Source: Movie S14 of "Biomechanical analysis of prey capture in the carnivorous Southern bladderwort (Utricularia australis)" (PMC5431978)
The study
The authors film single underwater suction traps (bladders) of Utricularia australis together with live water fleas, Ceriodaphnia dubia, one of its natural prey species, to relate the animal's behaviour and movement to the trap's movement. A leaf fragment with one trap, with no prey item visible when selected, was glued to a hollow needle in a small water-filled cuvette and animals were added.

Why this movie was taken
It is recording 14 of 14; recordings 6 and 13 used the same trap. Side view through a stereo microscope with a high-speed camera, greyscale transmitted-looking light, no stain or marker, single panel. The trap entrance faces left; the trapdoor, which bears trigger hairs on its outer face, lies in the entrance and is viewed through the translucent walls. 10,000 frames per second (0.1 ms per frame), played at 10 fps; 220 frames, about 22 ms. No clock or scale bar; the animal measures 0.57 mm long and 0.36 mm across, the entrance 0.53 mm high. Dark material inside the trap is not identified.

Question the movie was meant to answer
How do the animal and the parts of the trap move, and with what timing, when the animal is near the entrance?

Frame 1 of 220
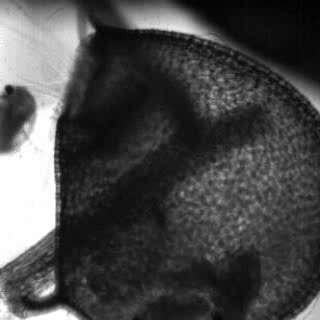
The bladder is a water-filled trap powered by elastic energy stored in its walls. In other work on Utricularia, glands pump water out until, after some 15–30 minutes or more, the pressure inside is below that outside and the flexible side walls are drawn inward (PMC4717191). A curved, hinged door, resting on a threshold, holds that pressure difference. When its trigger hairs are disturbed, the door is thought to buckle, swing inward and admit water within about a millisecond as the walls spring back; it then recloses. Whether the hairs act as simple levers or through an excitable signal has been debated. This recording tests how the flea's movements relate in time to those of door and walls.

At this moment the door appears closed and the trap undischarged: the flea, with its dark compound eye, lies in open water just outside the entrance, separated from the door by a clear gap, and its body shows no streaking that would suggest rapid suction. The broad dark bands across the translucent wall fit light bent by indrawn side walls, so the trap is probably set, though side view cannot measure their curvature and internal material also darkens it. Fine trigger hairs project from the lower part of the door past the flea's head, but I cannot tell whether the flea is touching one.

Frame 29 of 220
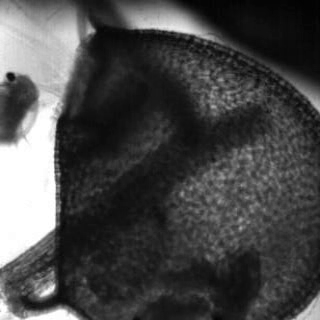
The flea is moving under its own momentum while the trap stays at rest. Over 2.8 ms it travels along the front of the entrance, head first away from the stalk and toward the upper rim where the door is hinged, and gains only slightly on the door. Scaled to the entrance height, this is roughly 0.09 mm, or about 30 mm/s on average. Water drawn in by the trap would carry it toward the door, so this is swimming.

The flea slows throughout, from about 45 to below 20 mm/s. This fits a coast after a stroke of the swimming antennae, with viscous drag taking the speed away at this small size, though the antennae are not clearly seen.

The door region, wall outline and wall shading hold still, so the trap's elastic energy, if it is set, remains stored. A water gap still separates the flea's body from the door, but as the animal advances its head and body come to overlap the outer parts of the trigger hairs. Contact is therefore possible, although side view gives no depth and the hairs show no clear bending yet.

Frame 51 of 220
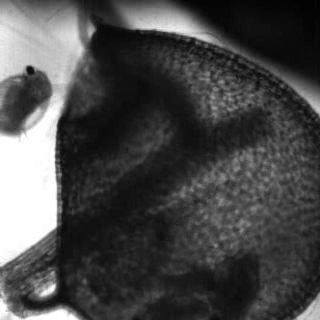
The trap fires in this interval, and the trigger hairs and door move first. The hairs begin to shift about 1.8–2 ms before the current frame, then swing toward the hinge and collapse against the door between about 1.5 and 1.1 ms before it. The door's visible inward bulge begins at the threshold about 1.4 ms before the current frame, grows slowly for 0.6 ms, then spreads over the whole door. In other work, buckling starts in the door's thin middle piece and folds the hairs onto its surface before it swings open (PMC4717191), so the collapse is probably an early sign of buckling. By now the glandular outer face of the upper door has also been drawn inside.

The flea responds to the door rather than its own stroke. It only creeps at first, turns trapward as the door deforms, then covers about 0.09 mm in the last 0.4 ms, near 0.2 m/s. That is several times its earlier swimming speed and now toward the entrance, so inflowing water is probably carrying it.

The front wall and wall shading first shift in the last 0.1–0.2 ms, fitting side walls starting to spring outward, and support the trap having been set. What tripped it remains open: the flea overlapped the hairs just before they moved and may have touched one, but contact cannot be confirmed.

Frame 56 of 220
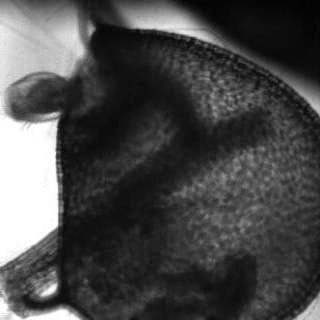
The trap's springing walls are now driving a strong inflow that pulls the flea head first into the mouth. The flea speeds up throughout this 0.5 ms. Its eye advances at roughly 0.3 m/s at first, near 0.8 m/s as its head reaches the door line, and about 1.2 m/s in the final step; in the current frame the head lies inside the entrance, with the eye faintly visible through the trap. That is some forty times its earlier swimming speed, strengthening the case for suction.

The flea also turns. Its head races inward while its hind body barely advances until the last step, swinging the long axis into line with the opening. The head is probably in the fastest water, since suction weakens steeply away from the mouth. This alignment presents the narrower body to the opening, and no snagging is visible.

The wall shading keeps shifting and the front wall below the entrance retreats, so the walls are still releasing stored energy. The pale zone stays wide, so the door is still open about 1.9 ms after it first bulged inward.

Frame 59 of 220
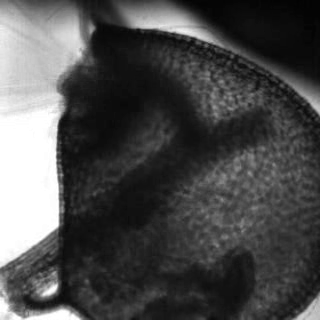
The trap has nearly swallowed the flea, and suction is still strengthening. Its hind end covers about 0.35 mm in 0.3 ms, speeding up from roughly 0.7 to 1.5 m/s, until only the rounded rear of the carapace remains at the mouth. The hind body, which lagged earlier, now moves fastest, as expected once it reaches the converging flow near the opening, with the rest of the body pulled ahead of it.

The flea enters nearly end-on, its roughly 0.35 mm breadth fitting the 0.53 mm entrance. It shows no braking or snagging and no visible stroke of its own, and no swimmer this size could plausibly resist such flow.

The door must still be open, about 2.2 ms after it first bulged inward, although the flea's body now darkens the pale zone behind the entrance and hides it. The wall's dark bands keep shifting and broadening, so the side walls are probably still moving outward and drawing in water.

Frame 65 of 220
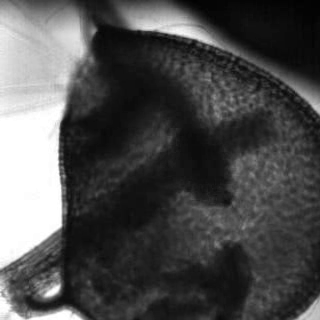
The flea is now captured. Its carapace clears the threshold in the first 0.1–0.2 ms of this interval, about 1.3 ms after the strong pull began and 2.3–2.4 ms after the door first bulged inward. The mouth turns translucent as the body leaves it, and the dark body crosses behind the pale zone before its blunt front emerges deeper in the lumen, still head first with the eye at its leading corner.

The flea also slows for the first time: its leading end advances at roughly 1.4 m/s or more at first, and near 1.1 m/s by the end. The incoming jet probably spreads and loses speed in the wide lumen, while drag brings the flea toward the local water speed. The walls are still recoiling: the front wall below the entrance retreats about 0.02 mm in this interval, at least as fast as before, so inflow has not ended. The dark material inside begins to tilt, probably stirred by it.

With the flea gone from the mouth, the pale zone is at its widest and the upper door face is still drawn inside, so the door stands open behind the animal.

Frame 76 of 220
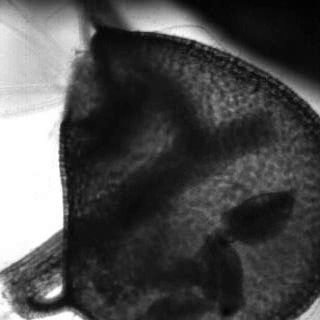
The trap's door begins to swing back while the inflow carries the flea into the lumen and turns it. From about 2.8 ms after it first bulged inward, the pale zone behind the entrance narrows by roughly 0.07 mm, and the knob-studded outer face of the upper door starts to reappear below the hinge. In other work the door's own elasticity drives this return once the inflow weakens (PMC4717191). The front wall's retreat is slowing to a stop, so most of the elastic recoil is spent.

The flea emerges from behind the dark wall band still head first, with its small head leading and the tapered rear of the carapace trailing. Its leading end slows from about 0.85 to 0.4 m/s in 0.4 ms, then the head meets, or overlaps in side view, the dark internal material. The rear then swings toward the trap's back wall, turning the body about 60° in 0.7 ms, fastest early on. By the end its centre drifts at only about 0.1 m/s.

The dark material shifts and tilts as the flea turns, so the head may be pivoting against it; a swirling jet could turn both without contact. No swimming stroke is visible, so the turn is probably passive.

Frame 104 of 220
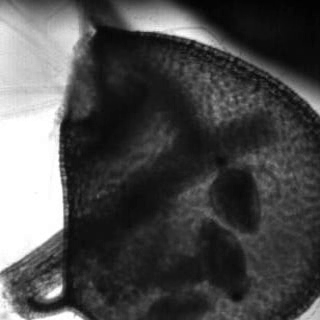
The trap recloses its door while the captured flea spins down inside. Over the first 1.2–1.5 ms the outer face of the upper door returns to the entrance line and knob-like structures, probably door glands, reappear at the threshold. The door's edge has thus come back about 5 ms after it first bulged inward, though the seal itself is not visible. The pale zone behind the entrance stays wide, so the door has returned without regaining its outward curvature. The front wall stops retreating just as the door comes back, so the visible recoil and the closure end almost together.

The flea turns another 95° or so in the same direction, slowing from about 50 to 20°/ms as drag dissipates the motion. Its head, with the dark eye, clears the internal material within 0.9 ms yet the turn continues, favouring a swirl and leftover spin over pivoting on contact. Its centre drifts back from the rear wall at only about 0.07 m/s, which fits recirculating water; no clear stroke is visible.

The internal body also tilts; its flea-like shape and dark end spot suggest prey from an earlier recording.

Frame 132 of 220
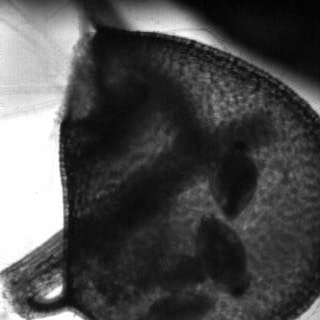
The captured flea is still being carried by the dying swirl inside a trap whose door is back at the threshold. It turns about 30–35° further in the same direction over 2.8 ms, slowing only gently to roughly 10°/ms, about half its rate at the end of the last interval. Its centre drifts about 0.08 mm away from the internal body, at about 30 mm/s. Viscosity should damp the spin of a body this small over a few milliseconds, so leftover spin and slow recirculation are probably enough.

That drift is close to the flea's earlier swimming speed, so speed alone no longer rules out swimming. Its smoothness and a slight shift of the internal body in the same direction favour water motion. A thin curved arc beside the body, probably a swimming antenna, is held out from the head and makes no clear stroke.

The door's edge and glands stay at the threshold, but the door remains dented inward: the pale zone behind the entrance is almost as wide as when the door first came back. It can apparently rest closed, or nearly so, in this buckled shape. The wall shading changes little, so most of the elastic recoil is probably spent.

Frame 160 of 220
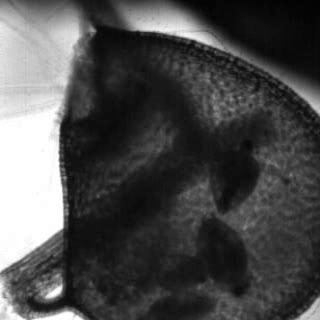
Viscosity is bringing the captured flea almost to rest while the trap's door stays at the threshold. The flea turns only about 10–15° more in the same direction, with its head easing toward the back wall and the tapered rear of its carapace toward the entrance. That averages roughly 5°/ms, about half the rate at the end of the last interval. Its centre shifts only about 0.02 mm, near 7 mm/s, and most of this comes early. A steady fade over a few milliseconds is what drag should do to leftover spin and a dying swirl in so small a body.

The drift is now well below the flea's earlier swimming speed. The probable antenna stays held out beside the body, and no stroke or struggle is visible, so the motion still looks passive; this cannot show whether the animal is stunned or simply between strokes.

The internal body barely tilts, so recirculation there is probably nearly spent. The door is still dented inward, its pale zone narrowing only slightly, so its elastic return is very slow at this stage. The wall shading shows no clear change. Resetting by pumping takes far longer than this recording.

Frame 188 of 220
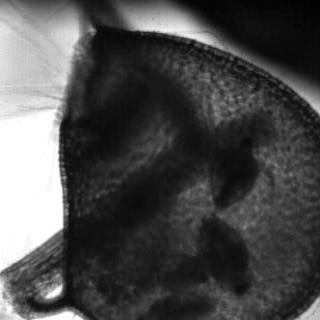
The trap's door snaps back to its outward-bulging shape late in this interval. The pale zone behind the entrance, wide since the door fired, narrows slowly for about 2 ms and then shrinks ever faster, mostly in the last 1 ms, while two trigger hairs unfold from the door and project into open water. The door's edge had already returned to the threshold, so this is the second stage of its recovery: unbuckling, complete about 15 ms after the door first bulged inward. In other work, unbuckling likewise unfolds the hairs and takes anywhere from 0.5 to 300 ms (PMC4717191). With inflow spent and the pressure difference much reduced, the bent door can probably recoil elastically, finishing with a fast flip. Its seal remains unseen.

The flea, already deep inside, turns only about 4° further and shifts roughly 0.02 mm, so slow door recovery does not cost the trap its prey. The probable antenna, held out from the head until now, starts to swing back along the body while the body stays still. This is the first hint of activity, but no thrust follows.

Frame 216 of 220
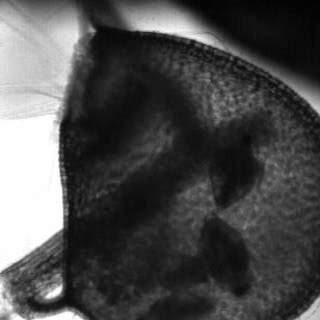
The captured flea is probably alive and moving a limb inside a discharged trap. The thin curved line noted earlier beside its body, probably a swimming antenna, swings in steadily over 2.8 ms until it lies against the carapace. Its tip covers about 0.07 mm, near 25 mm/s, while the body barely turns or drifts. With the swirl nearly gone, water alone would hardly move one limb this much faster than the body, so muscle action is likely, although an antenna bent during capture could also be relaxing passively. Because the body gains no clear thrust, I would not call this an effective swimming stroke. It does argue against the animal having been immobilised by the violent intake.

The door keeps its recovered shape, and its trigger hairs still project outside, shifting slightly as if settling after the flip. The wall shading is unchanged: the trap holds its prey with little elastic energy left, and re-arming would await the slow pumping of its glands.

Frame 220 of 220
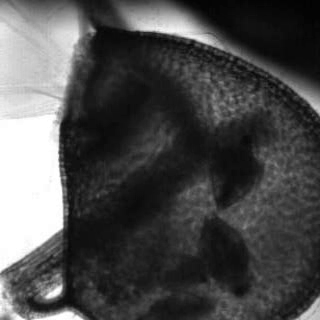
The discharged trap and its captured flea show no clear change over this last 0.4 ms. The flea's body neither turns nor drifts measurably, so viscosity has by now taken up nearly all the motion left from the inflow. The probable antenna stays against the carapace. At its earlier speed it would have moved only about 0.01 mm, so it has probably stopped or slowed, and a finished muscle stroke and passive relaxation both remain possible. The flea's survival is therefore likely but not proven.

The door keeps its outward bulge and its trigger hairs stay outside, about 18 ms after the door first deformed, which supports a stable recovery.

Overall, hair collapse and door deformation preceded the flea's rapid acceleration, and the flea was inside about 2.3–2.4 ms after the door first bulged inward. The door's edge was back at the threshold after about 5 ms, but the door took about 15 ms to regain its shape. Elastic recoil thus outpaced any visible escape response. The flea overlapped the trigger hairs before they moved, but whether it touched one was not resolved.

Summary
The bladder stores elastic energy in indrawn walls and releases it as suction when its door gives way. The flea first swam along the entrance, away from the stalk, at about 30 mm/s while the trap stayed still. At about 3.0–3.2 ms the trigger hairs began to shift, and by 3.9 ms they had collapsed against the door, which began to bulge inward at about 3.6 ms. By about 5 ms the walls were visibly springing, and inflow drew the flea in head first, turning it into line with the opening and accelerating it to about 1.5 m/s. It cleared the threshold at about 5.9–6.0 ms, 2.3–2.4 ms after the door first bulged. Inside, it slowed below 0.7 m/s by about 6.6 ms, then spun through about 200° as drag damped the motion, nearly resting by 16 ms. The door began to swing back at about 6.3 ms and its edge was at the threshold by about 9 ms, but it stayed dented inward until it flipped out at about 17.7–18.6 ms. Probable antennal movement accompanied and followed this while the trap stayed discharged.

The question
The movie answers most of this. The order is clear: the trigger hairs collapsed (frames 36–40) as the door began to buckle (from about 37), the flea then accelerated (46–59) as visible wall movement began (49–51), and the whole animal was inside by about frames 60–61. The door returned to the threshold at about frames 64–91, by when the front wall had stopped moving (about 78), and regained its outward curvature late (about 178–187). The flea showed no visible escape stroke during intake, and its speed was tens of times its swimming speed, so water moved it. The trigger was not fully resolved: the flea overlapped the hairs just before they moved, but side view cannot show contact. The moment of sealing was never visible, and side view cannot measure how far the side walls moved.

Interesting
1. The door recovers in two stages: its edge is back about 5 ms after first deforming, but its curvature flips outward only after about 15 ms. I am fairly sure of both stages, though not of the seal. The same delayed flip appears in recordings 6 and 13 of this trap, about 12–13 ms after the door moves. The door may rest closed while buckled until pressures equalise. Filming the door head-on with tracer particles would show when flow stops.

2. The trap's front outline below the entrance retreats by roughly 0.05 mm between frames 49 and 78, then holds. The profile may shorten as the side walls bulge, marking the end of most recoil. Rotation alone is unlikely: the upper rim stays still and the dorsal outline moves inward, where rotation about the rim would lift it. I am moderately confident; simultaneous side and top views would settle it.

3. The flea's probable antenna, held out for several milliseconds after capture, swings back to its body (about frames 164–210) with little body motion. It may have survived intake with its muscles working, but passive relaxation is possible, so confidence is low to moderate. Longer recordings, compared with freshly killed fleas drawn in the same way, would test this.

